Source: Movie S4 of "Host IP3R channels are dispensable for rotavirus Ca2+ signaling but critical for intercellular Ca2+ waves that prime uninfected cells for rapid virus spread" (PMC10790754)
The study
The authors infect cultured monkey kidney cell monolayers with rotavirus, film calcium live, and test what the host IP3 receptor (IP3R), a calcium release channel of the endoplasmic reticulum, contributes to calcium signalling and to infection. They used CRISPR/Cas9 to make an MA104 line lacking all three IP3R genes.

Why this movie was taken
It compares parental cells (left, labelled MA104) with the triple knockout (right, labelled MA104-IP3R-TKO) during infection. All cells express the cytosolic calcium sensor GCaMP6s (green, brighter when calcium rises). The virus, SA11-mRuby, makes the red protein mRuby3 from viral gene 7, so red marks infected cells. For live calcium imaging the paper gives a low dose (MOI 0.01), so most cells start uninfected. Widefield fluorescence, 37°C. The printed clock runs from 0.0 to 6.1 hours, about 1 min per frame; how long after infection 0.0 is, is not stated. Scale bars 50 µm.

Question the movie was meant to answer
How does calcium behave over time in infected cells and in the cells around them, with and without IP3R?

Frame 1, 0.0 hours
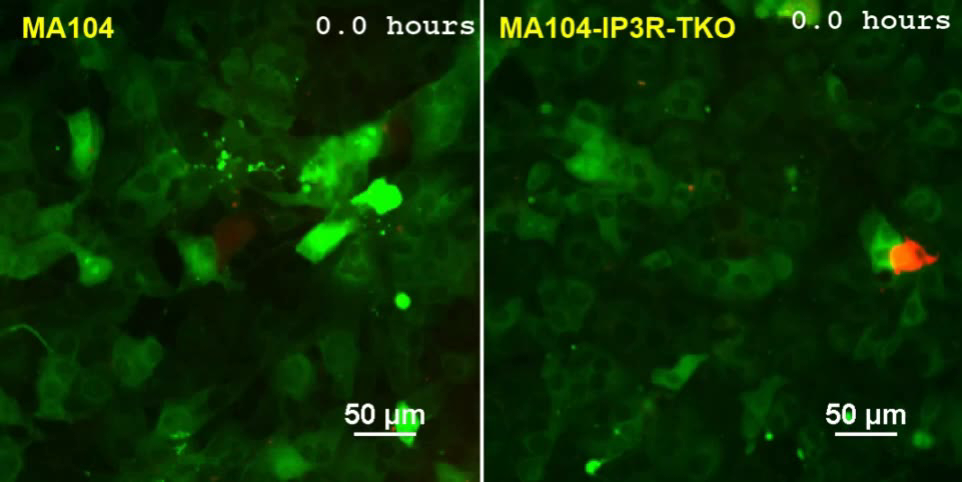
Each field is an epithelial monolayer in which a few rotavirus-infected cells sit among mostly uninfected neighbours. At rest, pumps keep cytosolic calcium low by loading it into the ER or exporting it. When a ligand activates a phospholipase C-coupled receptor, IP3 opens IP3R and the ER releases calcium in a pulse. Rotavirus taps the same store: in other work its NSP4 protein forms a leak channel in the ER, and infected cells release ADP, which triggers IP3-dependent calcium waves in neighbours through P2Y1 receptors. The knockout asks which signals need IP3R, those inside the infected cell, those in its neighbours, or both.

Most cells in both lines now look quiet, with dim cytosolic GCaMP6s around darker nuclei. The parental field has a faintly mRuby-positive cell near its centre and another beside the bright cluster, so viral protein is probably just accumulating. One knockout cell is already strongly mRuby-positive, showing that viral gene expression can proceed without IP3R, and that the two infections are not stage-matched. Several parental cells without obvious mRuby are very bright; high calcium, high sensor expression or dying cells could explain them, and only changes over time can separate these. The bright beads are probably cell fragments.

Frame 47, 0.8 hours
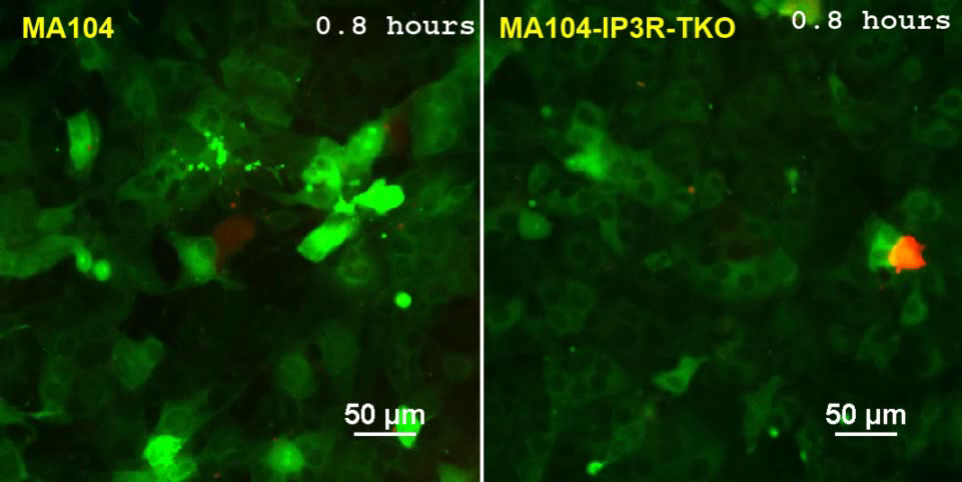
Infected cells in both lines are producing calcium signals, and IP3R is not required for all of them. In the parental field, the faintly mRuby-positive cell near the centre fires a short train of spikes alone between about 0.25 and 0.4 hours, the largest near 0.33, and each is down again within about a minute. Later rises are only weak. Calcium is therefore released or admitted and then cleared, rather than held high. The knockout's strongly mRuby-positive cell is far busier, swinging up and down every few minutes from the start. In earlier work such spikes came mainly from ER release and weakened when Orai1 entry was blocked [PMC6658527], so NSP4 leak fed by entry is plausible. It has also pulled in its pointed process, perhaps rounding as infection advances.

Late in the interval, an mRuby-negative parental cell far from the infected one flares, as do a process among the bright cells and part of the beaded structure. The beads may therefore include processes of living cells, not just fragments. No neighbour-to-neighbour wave is evident in either line, though brief ones could be missed. mRuby has barely changed.

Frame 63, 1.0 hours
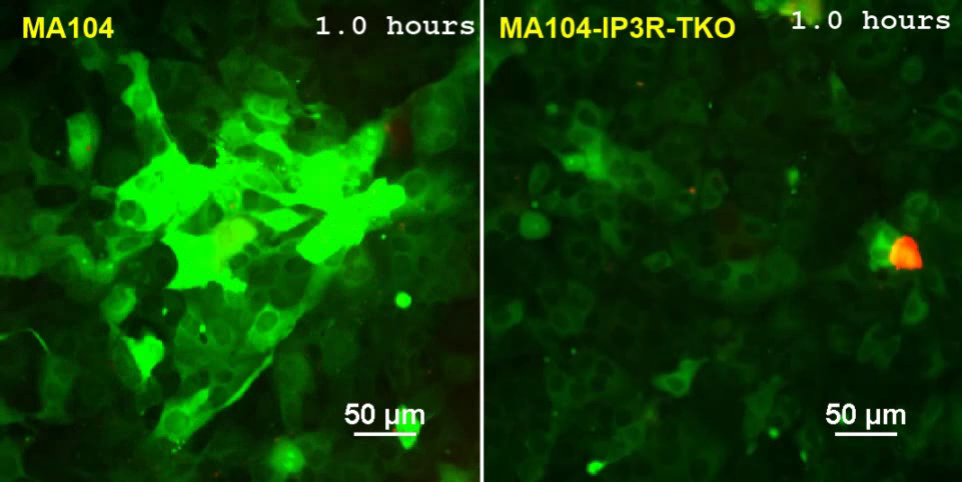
An intercellular calcium wave has now swept the parental monolayer. Around the faintly mRuby-positive cell, many mRuby-negative neighbours raise cytosolic calcium almost together, out to roughly 150 µm, while more distant cells stay mostly dim. This fits a diffusing signal: in earlier work, ADP from infected cells activates P2Y1 on neighbours, and IP3 opens IP3R to empty their ER stores. Spread through gap junctions is not excluded. The infected cell lights up too, but the wave appears within about a frame or two, so its source and direction are unresolved.

That infected cell also spiked alone at about 0.8 hours, recovered within minutes and rose weakly again near 0.9 hours, so its own calcium rise need not recruit neighbours. Several members of the bright cluster join the wave, so those are probably living, responsive cells.

The knockout's infected cell again peaks near 0.9 hours and fades without a surrounding wave. This fits neighbours needing IP3R to respond, though the cell may simply not have released a messenger.

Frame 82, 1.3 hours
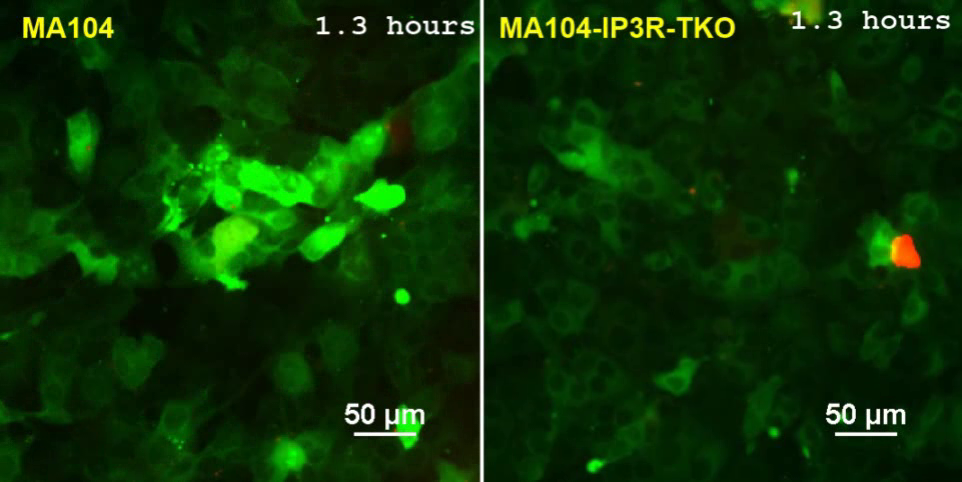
The parental monolayer now fires wave after wave, clearing its cytosolic calcium between them within about a minute. A compact burst reaching about 80 µm comes first, at 1.1 hours. Near 1.2 hours the infected cell and the neighbour touching it rise, other cells within about 80 µm join a minute later, and after another minute cells out to roughly 165 µm respond while some of the nearest begin to dim. That order supports a messenger spreading outward from the infected cell, as ADP would. Everything is dim in the next frame, yet a further wave follows a minute later. The largest so far comes at 1.3 hours, growing from about 110 to 170 µm within a minute and involving more than half the field. Neighbours that fire again after about two minutes have probably emptied only part of their ER store or refilled it fast. By the end only the infected cell and its closest neighbours are still raised.

Much of the bright cluster also dims between waves, so its brightness was largely calcium.

The knockout's infected cell keeps fluctuating, yet its neighbours stay quiet. Elsewhere, a rounded mRuby-negative knockout cell elongates and separates into smaller bodies, dividing or perhaps fragmenting.

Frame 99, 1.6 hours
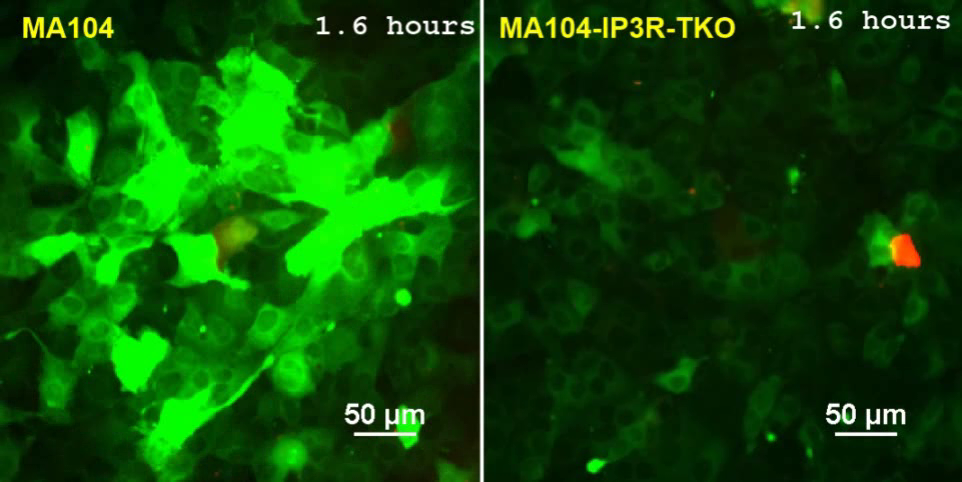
The parental monolayer fires four more separate waves in about 15 minutes, so signalling is repetitive rather than a single lasting release. The first, near 1.4 hours, reaches about 135 µm; within a minute most responders are falling and soon only the cell touching the infected one is still clearly raised. Waves near 1.5 and just before 1.6 hours reach about 150–175 µm, each fading to rest within two minutes. The last, at 1.6 hours, covers about 60% of the field, with cells out to roughly 195 µm responding. Reach therefore grows over the series, probably because more messenger was released or because more distant neighbours had recovered receptors and ER stores.

The infected cell rises strongly in the first wave but only modestly as the largest one crosses the field, then somewhat more a minute later. Wave size is not a simple readout of its cytosolic calcium, although its peak may fall between frames. Its mRuby is now clear whenever calcium falls.

The knockout's infected cell peaks again near 1.4–1.5 hours and subsides, its neighbours still silent. Repeated failure strengthens the case that waves need IP3R, but release and response remain unseparated.

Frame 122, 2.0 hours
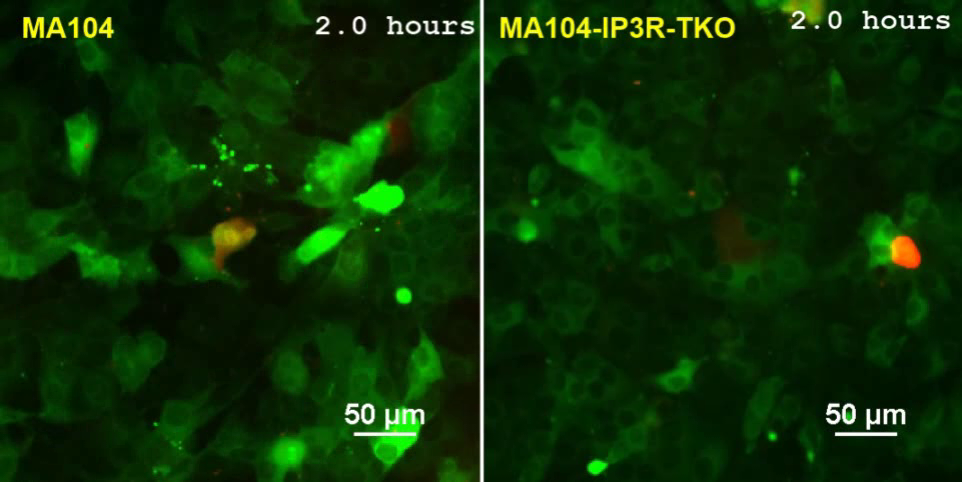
The parental infected cell recruits its neighbours again and again within minutes, so their calcium machinery resets quickly. After a short lull, a wave at 1.7 hours reaches about 130 µm. It clears, and two minutes later a larger one begins, spreading from about 150 to 190 µm in a minute and crossing two thirds of the field, with the infected cell clearly raised throughout. Near-full responses so soon after the last suggest that neither ER stores nor receptors were exhausted.

Near 1.9 hours the infected cell rises again. A minute later mRuby-negative cells roughly 65–190 µm away on one side fire while the touching neighbour stays dim. Messenger may have passed nearer cells that were still refractory, or a second source may have started it. At 2.0 hours another wave lights almost half the field, and a minute later a few cells nearly 200 µm away are still raised, probably its outer edge.

In the knockout, the strongly mRuby-positive cell fluctuates weakly and rounds up, consistent with advancing infection. A second, faintly mRuby-positive knockout cell is also visible, and neither has recruited neighbours, though its weak mRuby may mean an early stage.

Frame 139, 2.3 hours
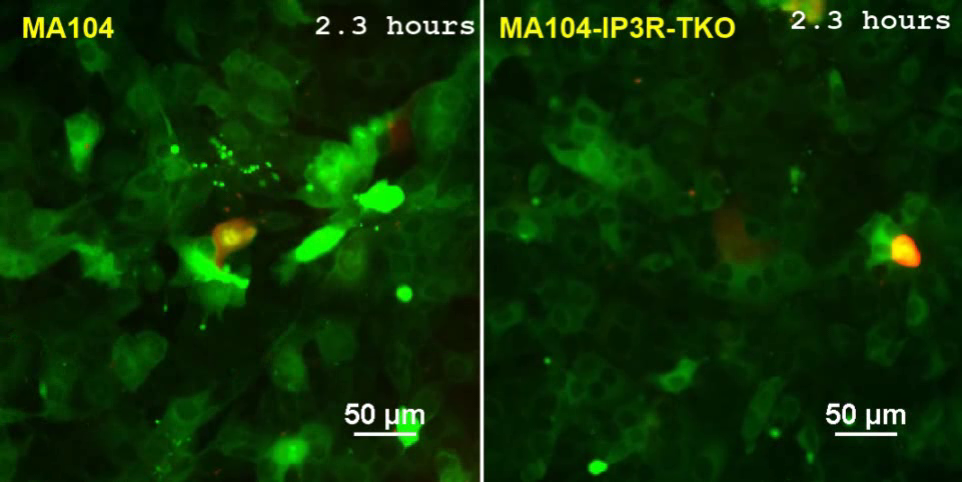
Signalling in the parental monolayer now stays mostly local, reaching a few cells rather than a broad field. The distant cells raised at 2.0 hours are dim by 2.1. The infected cell then spikes twice about two minutes apart, and with the second spike the neighbour touching it, the elongated mRuby-negative cell facing it and part of the bright cluster all flare. A minute later the infected cell and touching neighbour have fallen while the cluster stays raised, recovering soon after. Messenger spreading from the infected cell could explain this order, but the second mRuby-positive cell, which borders the cluster, is another possible source. A further infected-cell spike near 2.2 hours recruits nobody.

Next, calcium rises around the infected cell's narrow process, and two or three minutes later the mRuby-negative cell touching it flares out to its thin margins. Contact may expose that neighbour to the most ADP, or gap junctions may pass the signal; the first rise could also be in the neighbour's overlapping edge. Small messenger releases probably explain the short reach.

The knockout's strongly infected cell peaks near 2.1 and again at 2.3 hours, with no clear wave in its neighbours, so its repeated calcium rises do not need IP3R.

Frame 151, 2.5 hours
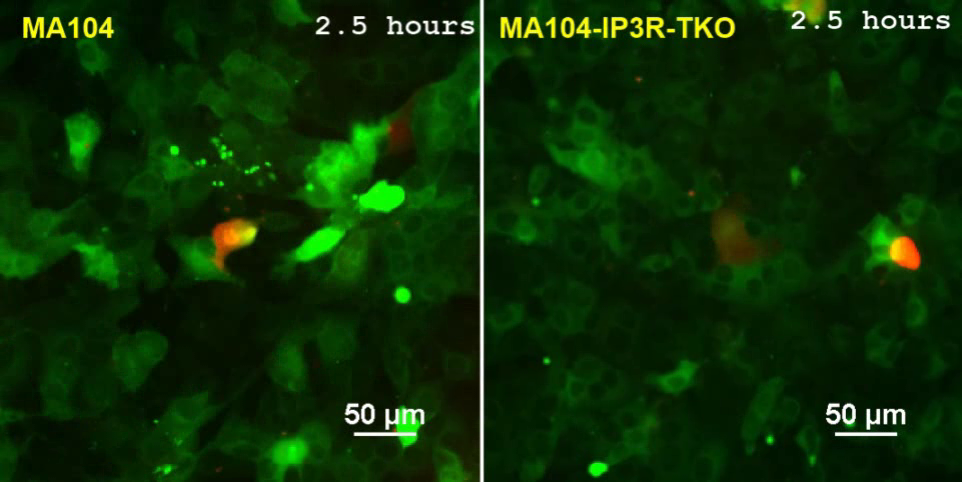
The parental monolayer returns from local signalling to broad waves, so the short reach seen before did not reflect exhausted neighbours. The flare in the touching cell at 2.3 hours grows within a minute into a patchy wave reaching the bright cluster and cells up to about 145 µm away, and all are dim a minute later. Near 2.4 hours calcium rises in the infected cell alone. About two minutes later mRuby-negative cells on all sides are intensely bright, out to roughly 160 µm. In the next minute near cells dim while cells out to about 185 µm are raised, and then the field is quiet. That order and centring favour ADP diffusing from this infected cell and opening IP3R in neighbours; the second mRuby-positive cell shows no clear rise. Responses are uneven, perhaps through differences in P2Y1, stores or sensor level.

In the knockout, the faintly mRuby-positive cell gives its first clear calcium rises. One near 2.35 hours fills its middle and lower parts strongly, with a sharp edge against its dimmer upper end, and is gone a minute later; a weaker one follows near 2.45. Two infected cells therefore signal without IP3R, probably through NSP4 leak and plasma-membrane entry. Their neighbours stay silent.

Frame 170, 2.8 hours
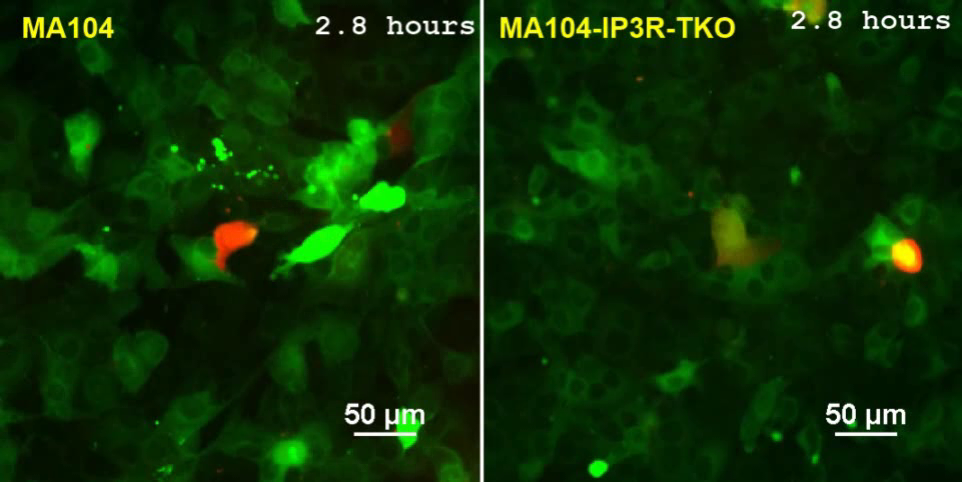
The parental monolayer switches back to local signalling, even when calcium in the infected cell rises strongly. Near 2.6 hours the mRuby-negative cell touching it flares out to its thin margins, and a minute later the infected cell peaks high while that neighbour is already falling. Near 2.7 hours the infected cell peaks higher still. This time the touching cell, the elongated cell facing it and a patch of other close neighbours respond together, but only within about 90 µm, and nearly all are dim a minute later. Another rise in the infected cell two minutes on recruits only the elongated cell, including its ruffled end. Small ADP releases, or temporary desensitization of the previous responders, could explain these changing groups. The elongated cell brightens once more at 2.8 hours with the infected cell at rest, so that response is either delayed or its own.

In the knockout, the strongly infected cell jumps to a high level near 2.7 hours and holds it to 2.8, a change from its earlier spikes. The faintly mRuby-positive cell now spikes repeatedly, near 2.6 and most strongly at 2.8 hours, when its whole body fills. IP3R-independent signalling is therefore recurrent there. No broad wave follows.

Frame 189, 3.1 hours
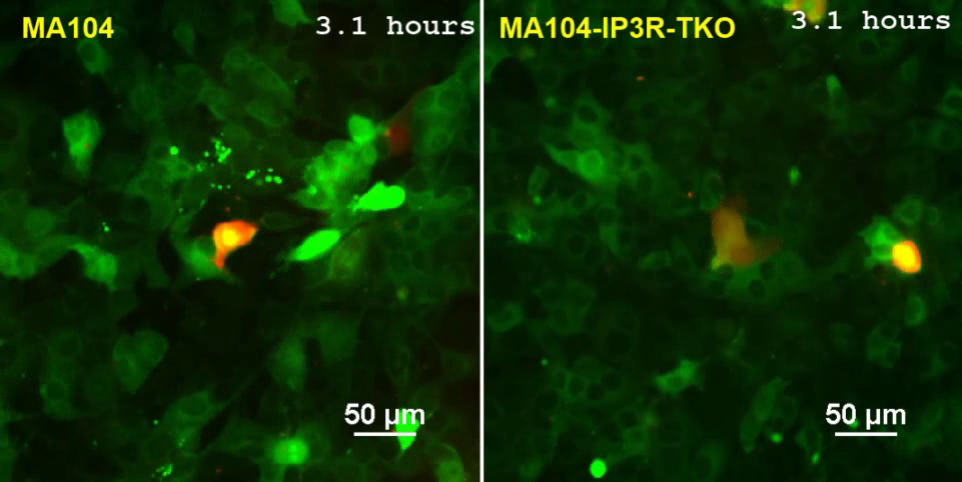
The parental monolayer fires one more broad wave and then quietens to small bursts. At 2.8 hours the infected cell rises with mRuby-negative cells out to about 175 µm, covering some 40% of the field. A minute later most are dim, but the infected cell and the neighbour touching it stay raised. Near 2.9 hours the bright cluster and the elongated cell flare with little change in the infected cell, so this burst may come from cells there, including the second mRuby-positive cell beside the cluster. Near 3.1 hours the infected cell spikes and a few close neighbours follow weakly. Between bursts the infected cell is low with mRuby dominating, and its neighbours are quiet too, a pairing that supports it as their usual driver but remains a correlation. At 3.1 hours calcium rises abruptly in the infected cell, strongest in a round central region, probably its nucleus or thickest part, with neighbours still dim.

In the knockout, the once faint cell falls and rises repeatedly, peaking just before 3.1 hours. The strongly infected cell stays mostly raised, dipping near 2.9–3.0, perhaps because leak and entry now outpace clearance. Neither triggers a wave. A small mRuby-negative knockout cell far from both brightens for two or three minutes, so some uninfected cells may also signal without IP3R.

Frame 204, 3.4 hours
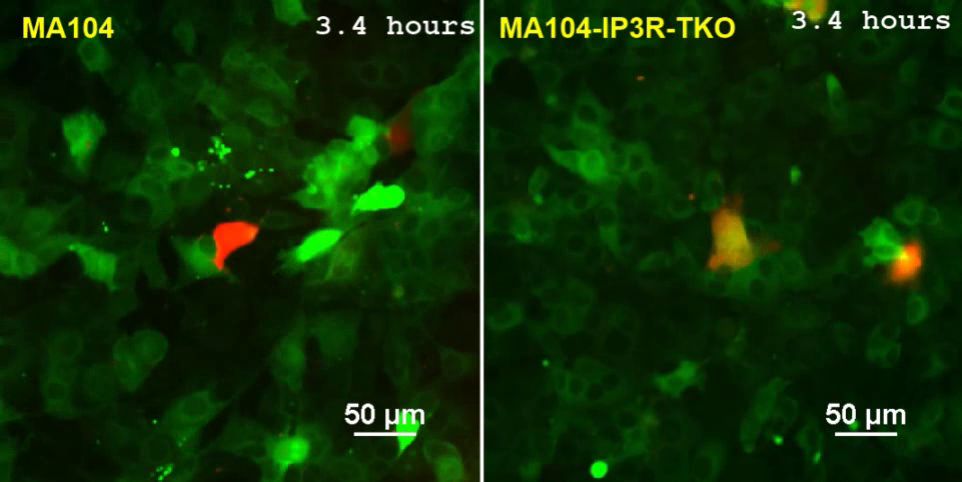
The parental infected cell's calcium rise at 3.1 hours is followed within a minute by the largest wave yet. mRuby-negative cells on every side fire together out to at least 200 µm, lighting about three quarters of the field. Because the infected cell rose first and the response surrounds it, ADP released from it and opening IP3R in neighbours fits well. A minute later only scattered outer cells, mostly on one side, remain raised, so nearly all clear within two minutes; messenger still moving outward could explain the late ones. The infected cell itself clears over about five minutes. Near 3.4 hours it spikes again and recruits only its touching neighbour and a few cells within about 100 µm.

In the knockout, the second infected cell, now clearly mRuby-positive, spikes several times, reinforcing IP3R-independent signalling. The strongly infected cell swells and blurs from about 3.1 hours, and its calcium signal then declines smoothly without any further spikes, suggesting lysis or detachment, though focus loss could contribute; mRuby seems to refresh only about every ten minutes, so its outline is timed coarsely. If it lysed, it should have spilled nucleotides, so its neighbours' silence would favour a failure to respond rather than absent messenger.

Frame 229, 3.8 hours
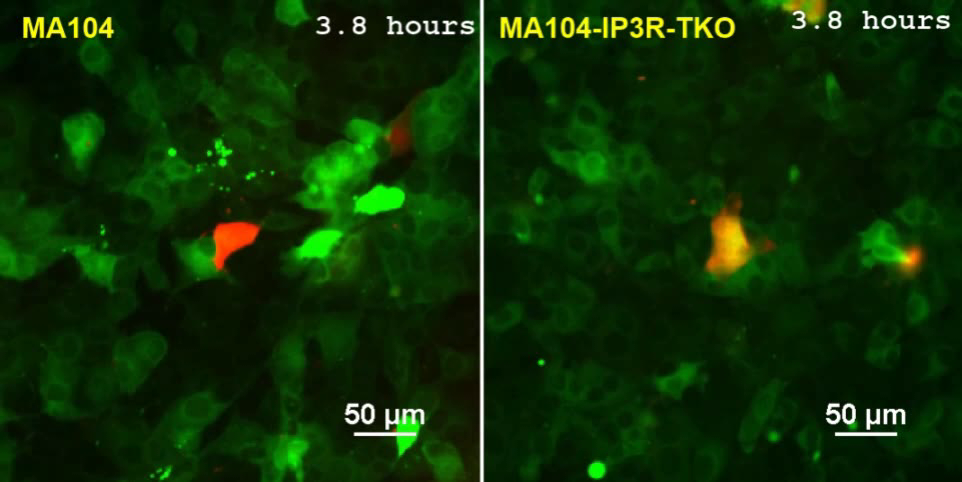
In the knockout, the second infected cell keeps spiking without IP3R, rising and falling every few minutes rather than holding calcium high. Strong peaks come near 3.6, 3.65 and 3.7 hours, each largely cleared within a minute or two. They are not uniform: just before 3.7 hours its rounded upper part is bright while the lower part is low, and at other moments both rise together. Local entry or NSP4 leak could produce this, as could two abutting infected cells out of step. During a strong peak a small mRuby-positive projection at its side also brightens, so this is probably its own process, although a small infected neighbour is possible. The mRuby-negative cells touching it stay dim.

The remains of the strongly infected knockout cell shrink again by about 3.5 hours to less than half their previous mRuby area, and stay blurred where neighbours' processes converge. Their calcium signal no longer fluctuates, which favours a dead or detached cell, perhaps extruded, over simple focus loss. Its neighbours still show no clear calcium rise.

The parental infected cell stays low in calcium, with mRuby dominating, and no wave crosses its neighbours. Only a group at the far edge of the field flares, near 3.4 hours, perhaps driven by a cell outside the field.

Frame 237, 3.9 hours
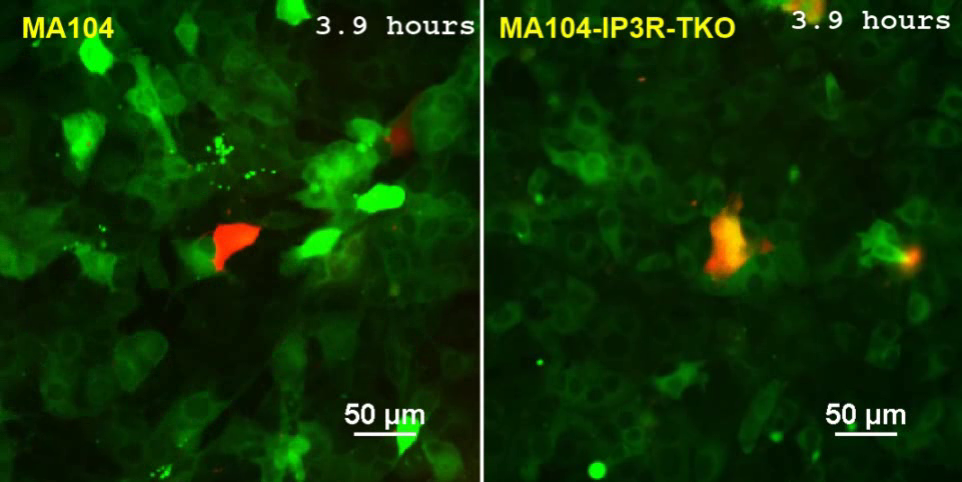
The parental monolayer ends its pause with two bursts in quick succession, so its neighbours had stayed responsive. Near 3.8 hours mRuby-negative cells on one side flare strongly while the infected cell barely rises. About two minutes later the touching neighbour lights up to its margins and the bright cluster on the opposite side responds, with the infected cell modestly raised. Nearly all are dim about a minute after that, showing how fast their pumps clear calcium. This one-side-then-other order leaves the source uncertain: the infected cell may have released ADP twice, or another cell began or relayed the signal.

Near 3.9 hours the infected cell's centre rises slightly as the touching neighbour flares again with a few nearby cells. These recover, and cells roughly 130–190 µm away on that side are now raised, fitting outward spread of messenger, though independent firing is possible.

In the knockout, the infected cell peaks sharply near 3.9 hours and subsides, while its neighbours stay silent, again separating its own calcium rise from an intercellular wave.

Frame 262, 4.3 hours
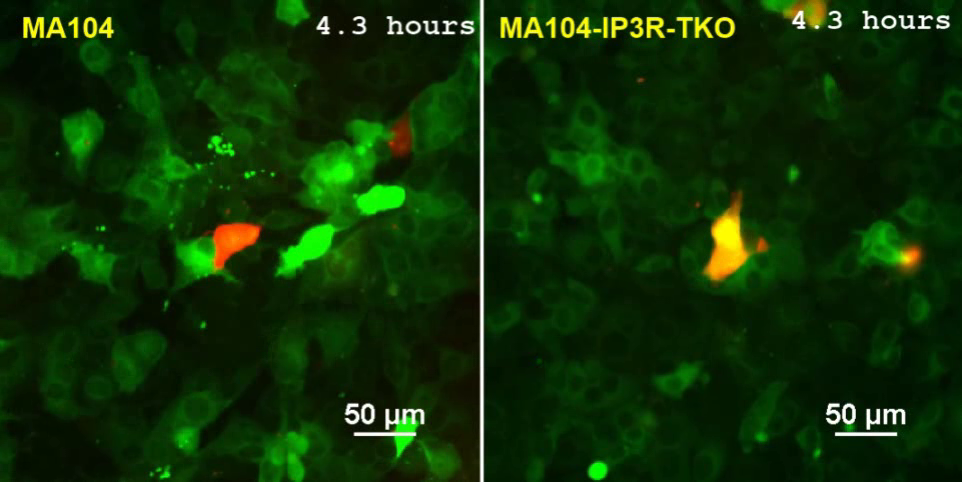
The parental monolayer rests, gives one strictly local burst and then begins to respond again around the infected cell. The distant cells raised at 3.9 hours are dim by 4.0, and for about ten minutes the infected cell shows mainly mRuby among quiet neighbours. Near 4.1 hours its calcium then jumps as high as in any wave. Close neighbours brighten weakly around it, and a minute later the touching neighbour flares to its margins, but nothing beyond about 75 µm responds. This order fits the infected cell as the source, and shows that even a strong rise inside it need not start a broad wave; it may have released little ADP, or released it at only part of its surface. A second rest of about ten minutes follows. By 4.3 hours calcium has risen moderately in the infected cell's centre, and the touching neighbour and the elongated cell facing it begin to brighten.

In the knockout, the infected cell spikes every minute or two, with a brief low near 4.2 hours and strong peaks again by 4.3. Its neighbours remain dim even though these rises look at least as large as the parental cell's, so a large calcium rise inside an infected cell is not enough to start a wave here.

